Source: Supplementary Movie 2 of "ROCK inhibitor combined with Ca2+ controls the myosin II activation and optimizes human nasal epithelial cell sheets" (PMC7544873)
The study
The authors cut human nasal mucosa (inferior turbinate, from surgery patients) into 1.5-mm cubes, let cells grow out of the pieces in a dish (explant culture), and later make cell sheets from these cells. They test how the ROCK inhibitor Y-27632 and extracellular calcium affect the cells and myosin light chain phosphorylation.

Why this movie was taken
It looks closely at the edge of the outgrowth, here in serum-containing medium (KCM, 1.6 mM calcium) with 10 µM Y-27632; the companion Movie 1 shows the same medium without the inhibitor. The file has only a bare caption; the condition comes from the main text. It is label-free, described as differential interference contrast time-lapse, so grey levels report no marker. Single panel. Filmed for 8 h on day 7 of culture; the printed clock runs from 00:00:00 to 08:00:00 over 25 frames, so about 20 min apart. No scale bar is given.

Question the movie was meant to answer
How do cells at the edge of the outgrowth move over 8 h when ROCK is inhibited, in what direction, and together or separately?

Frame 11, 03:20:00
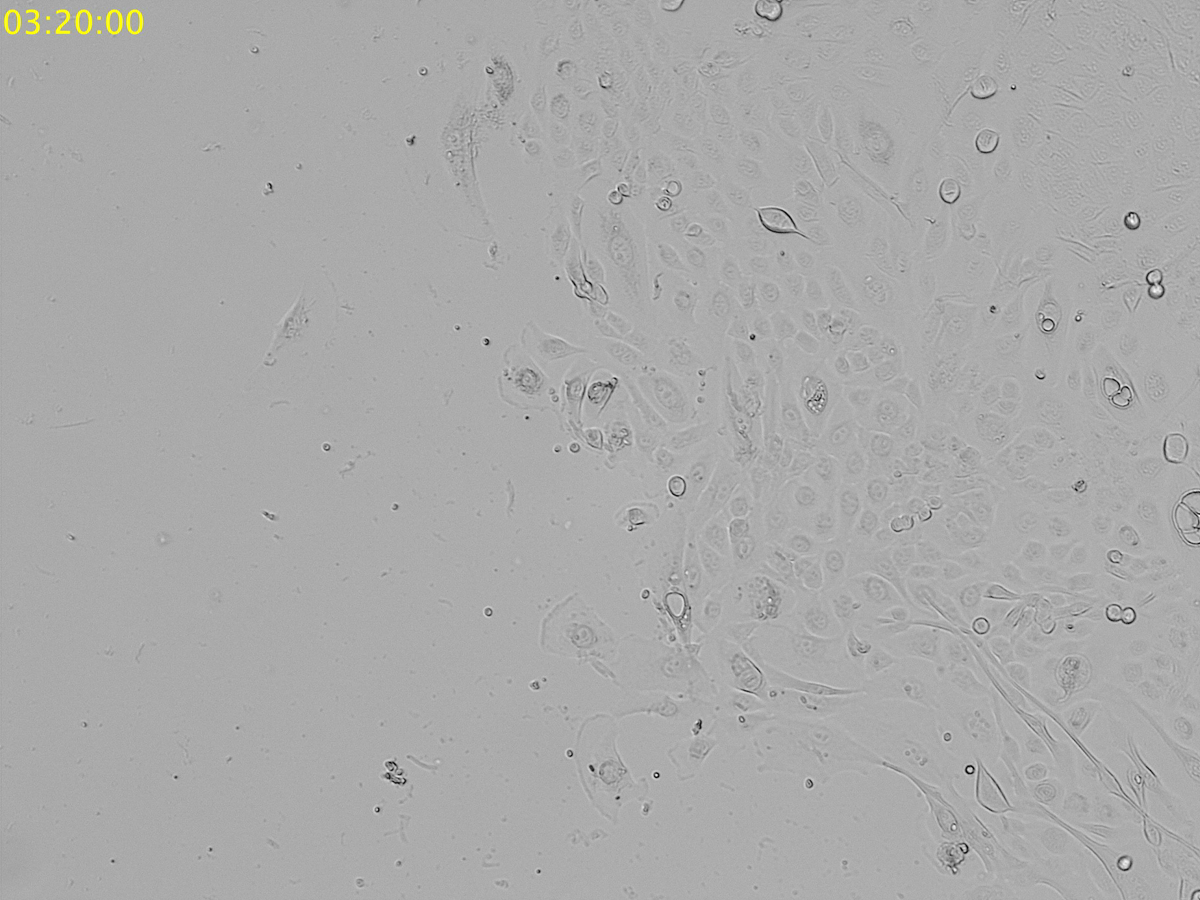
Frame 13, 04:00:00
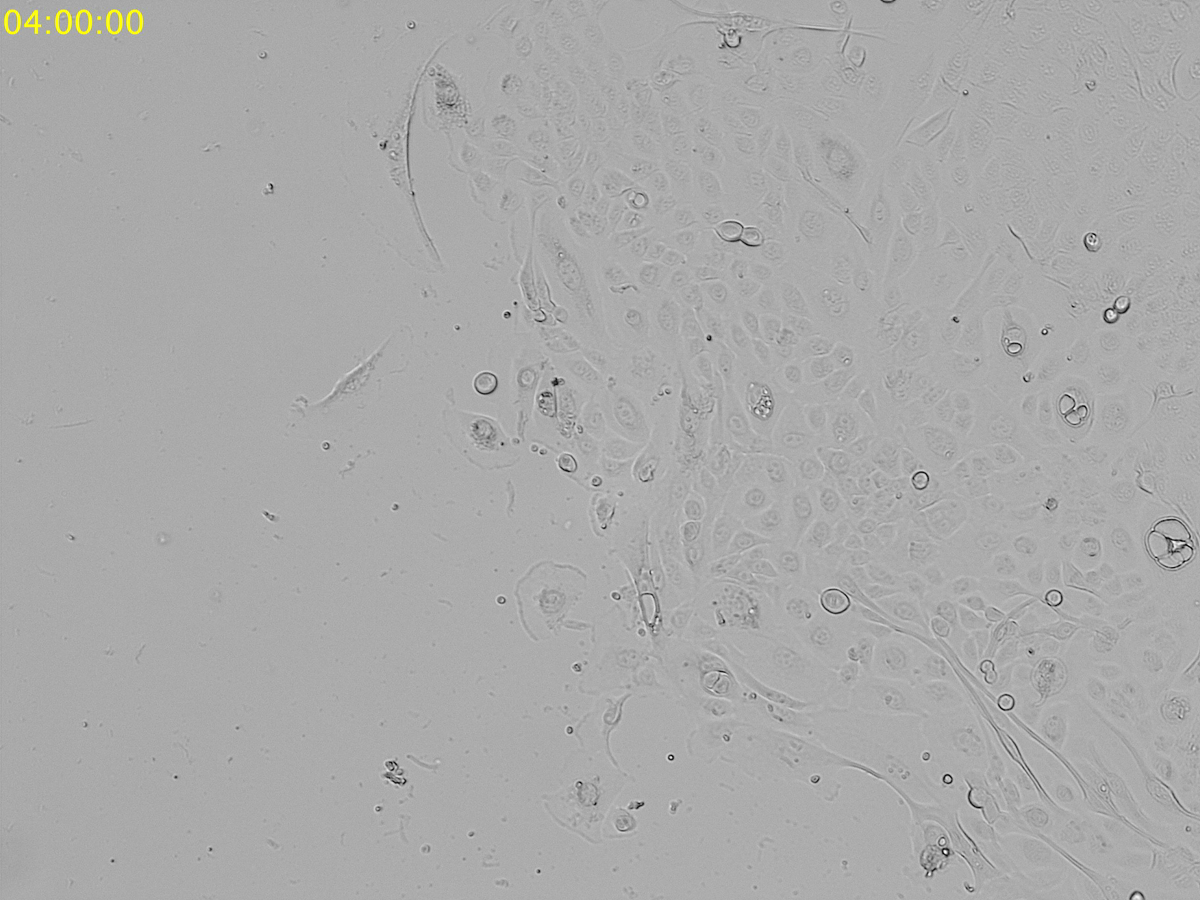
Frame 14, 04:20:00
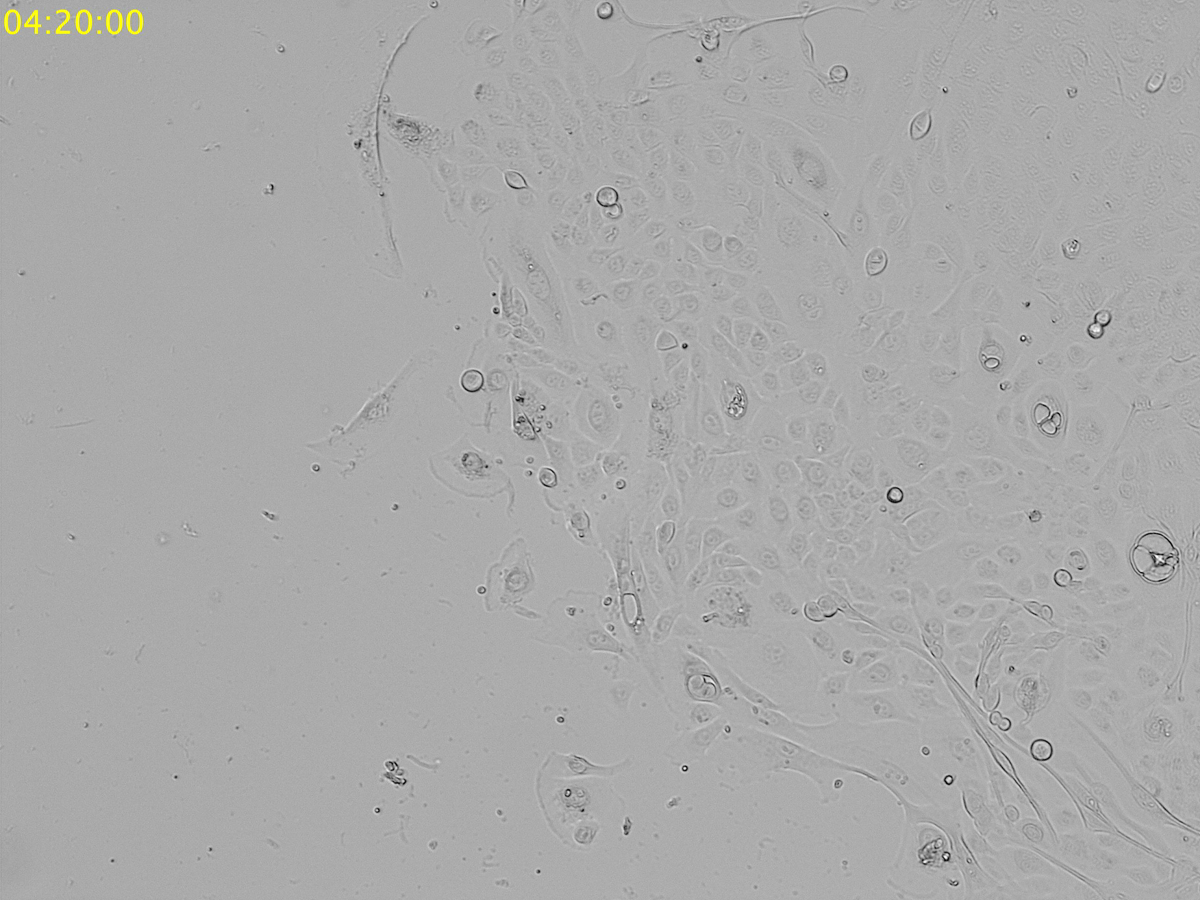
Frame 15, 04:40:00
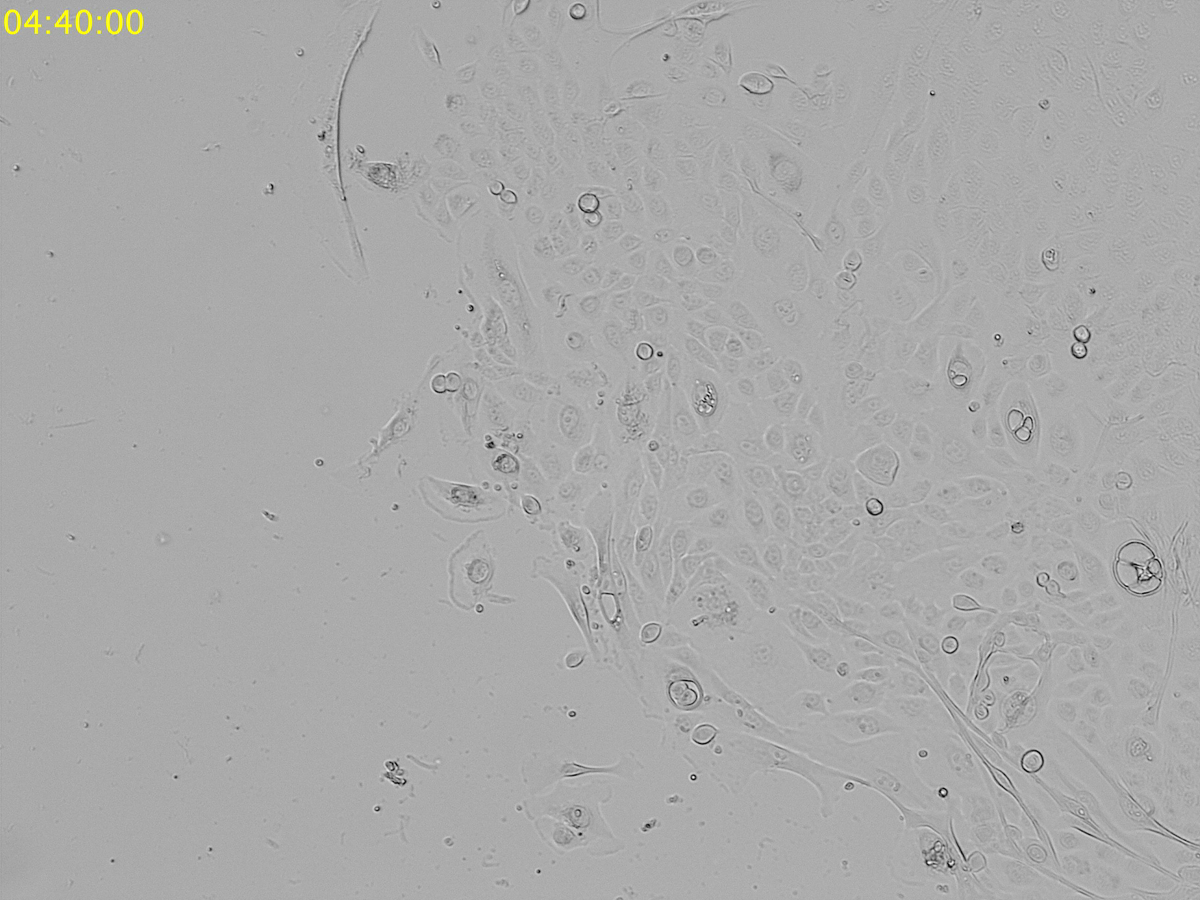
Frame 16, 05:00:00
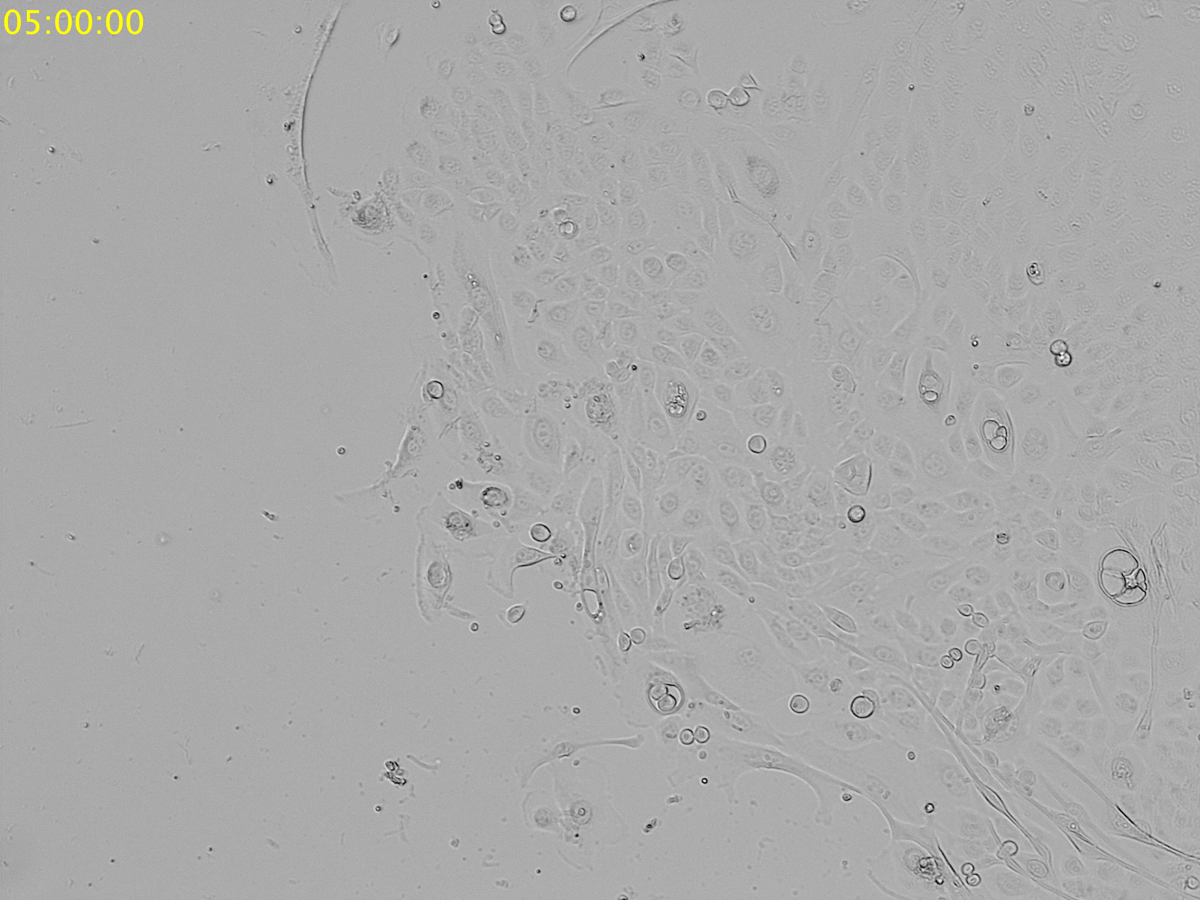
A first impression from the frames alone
One dark granular cell may make a single smooth loop: along the margin, outward, then back to the sheet. The notes describe this cell in pieces. Linked across frames, a dark granular cell starts near the polarised flat cell at the upper border and slides down the margin from about 03:20 to 06:00. It then swings outward into open dish by 06:40, runs back up parallel to the margin by 07:20, and heads toward the sheet at 07:40-08:00. Its heading seems to turn steadily in one sense, with similar steps between frames, which does not look like random re-polarisation. Possible causes are intrinsic turning bias (chiral crawling), attraction back toward the sheet, or deflection by the second granular cell that comes close after 07:00. The turn seems to begin before that approach, which slightly favours the first two. This is one track, and an identity swap between the two granular cells late on is possible.

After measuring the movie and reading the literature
One crawling nasal cell makes a U-turn
In a drug-treated culture of human nasal cells, one crescent-shaped cell left the edge of the cell sheet, turned smoothly through about a half-circle in three hours and came back beside the sheet, but it is a single case, its cause is untested, and nothing here shows a preferred handedness or a pull back to the sheet.

First the limits: this is 1 cell of 4 tracked long enough to test, the drug-free movie has no free cells to compare, and no test of cause can be run on these data.

Under ROCK inhibition, cells at the edge of the nasal outgrowth loosen and several crawl alone. One dark granular cell does much of what the first reader described, and it is one cell: it carries a small ring-shaped vesicle and later a needle-like debris tuft, so the suspected swap with the paler granular cell did not happen.

From about 05:00 to 08:00 it crawls down and outward, then left, then up, then up-right to the sheet margin. All eight signed turns at frames 17-24 are clockwise, though two are within error; they sum to about 200 degrees (170-231 with 6 px jitter), and frames 19-25 fit a circle of radius 79 px within 5.4 px. Re-seeding the tracker kept all eight clockwise in 200 of 200 runs. Drift is below 1 px. It is a U-turn, not a closed loop, and it does not begin at 03:20: at frames 11-16, while the cell touches a flat cell and the sheet, turns have mixed sign. By eye the dark rear rim swings round with the path.

Is it more than chance? Only modestly. With turns like those of the other cells and random sign, a turn this large appears somewhere in 20% of simulations, eight same-sign turns in 18%, both in 3%, and the window was chosen afterwards.

Why does it turn? The other granular cell is unlikely: they separate from 70 to 144 px as the turn builds and come near only after its peak. Attraction to the sheet fits the end but not the start, and cell K simply leaves, near straight. Handedness is undecided: cell D turns the other way (+107 degrees), and I withdrew cell M as evidence because it barely moves there. My best guess is spontaneous turning of a crescent-shaped crawler; chance re-orientation after contact is the main rival. Circular paths of fan-shaped fish cells are already described and modelled. Those models need contractile myosin, which the drug should weaken; it cannot be seen in this cell.

The paper says that with the drug cells 'only moved toward the periphery' and some migrated individually (Fig. 2F). I found no tracks there, nor mention of this U-turn or of the cell that crosses open dish toward the sheet, two small exceptions. All six figures were viewed; the supplement was unavailable. Overall: a real, well-tracked single event of a known kind.

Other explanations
1) Chance re-orientation, perhaps set off by release from contact with the sheet and the flat cell, ~25%. For: contact at frames 11-16 precedes the outward swing; a check null not strongly rejected. Against: turns are unusually smooth and one-sense.
2) Attraction back to the sheet, ~10%. For: f23-25 run up and right to the margin. Against: the first part of the arc (f17-21) turns the cell away from the sheet, which lies to its right; cell K goes outward for the whole movie.
3) Fixed handedness (chiral crawling), ~10%. For: 8 of 8 turns clockwise; the earlier pass at frames 1-5 leans clockwise (121 to 88 deg). Against: only one other cell is informative and it turns the other way (D, best 8-turn window +107). K is near straight. M gave +127 hand-read and +223 refined, but in windows containing steps of only about 6-20 px, so its angles are noise and I do not count it. One cell each way cannot settle handedness.
4) Deflection by granular cell B, ~5%. Against: A-B distance rises 70 to 144 px (f18-21) while the turn builds; closest late distance 78-83 px (f23-24) is after the peak turn.
5) Identity swap or drift, ~3%. Against: carried vesicle and tuft; shift change under 1 px.

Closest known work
Nearest: PMC5705165 (opened, passages): free-boundary model; states that fish keratocyte tracks often change from straight to circular and that circular motion is a robust solution. Same: one-sense turning of a crescent cell. Left as new: only that one such turn is seen in a human nasal culture under a ROCK inhibitor.
PMC6050267 (opened, passages): fish keratocytes turn toward the side where rear stress fibres are ablated. Differs: laser cut, fish.
PMC12387757 (opened, passages): nuclei and cytoplasm of isolated Caco-2 cells rotate clockwise; migrating cells excluded. Differs: no curved crawling.
PMC4556056 (opened, passages): Y-27632 disorders the leading edge of TE-10 sheets. Differs: no looping single cells in passages read.
PMC4055106 (opened, passages): no obvious effect of Y-27632 on keratinocyte migration.
Not opened, abstracts only: PMC3086868, PMC9563996.

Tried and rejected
Identity swap (rejected: carried vesicle/tuft, continuous paths). Drift (rejected). Deflection by B (peak turn precedes late approach). Single steady turn from 03:20 (rejected: mixed signs until f16). General homing to the sheet (K leaves; early arc turns away). Handedness: undecided, one cell each way. Random-turn null: size of turn alone not unusual (20%), one sense alone not unusual (18%), both 3%, post hoc. M as counter-example withdrawn: automatic refinement changed its best window from +127 to +223, it hardly moves there. K stays near straight with either reading (window sums within 44 deg). Automatic rim polarity failed; polarity is by eye. D's identity was linked by eye; A, B, D were hand-seeded then refined; C hand-read.

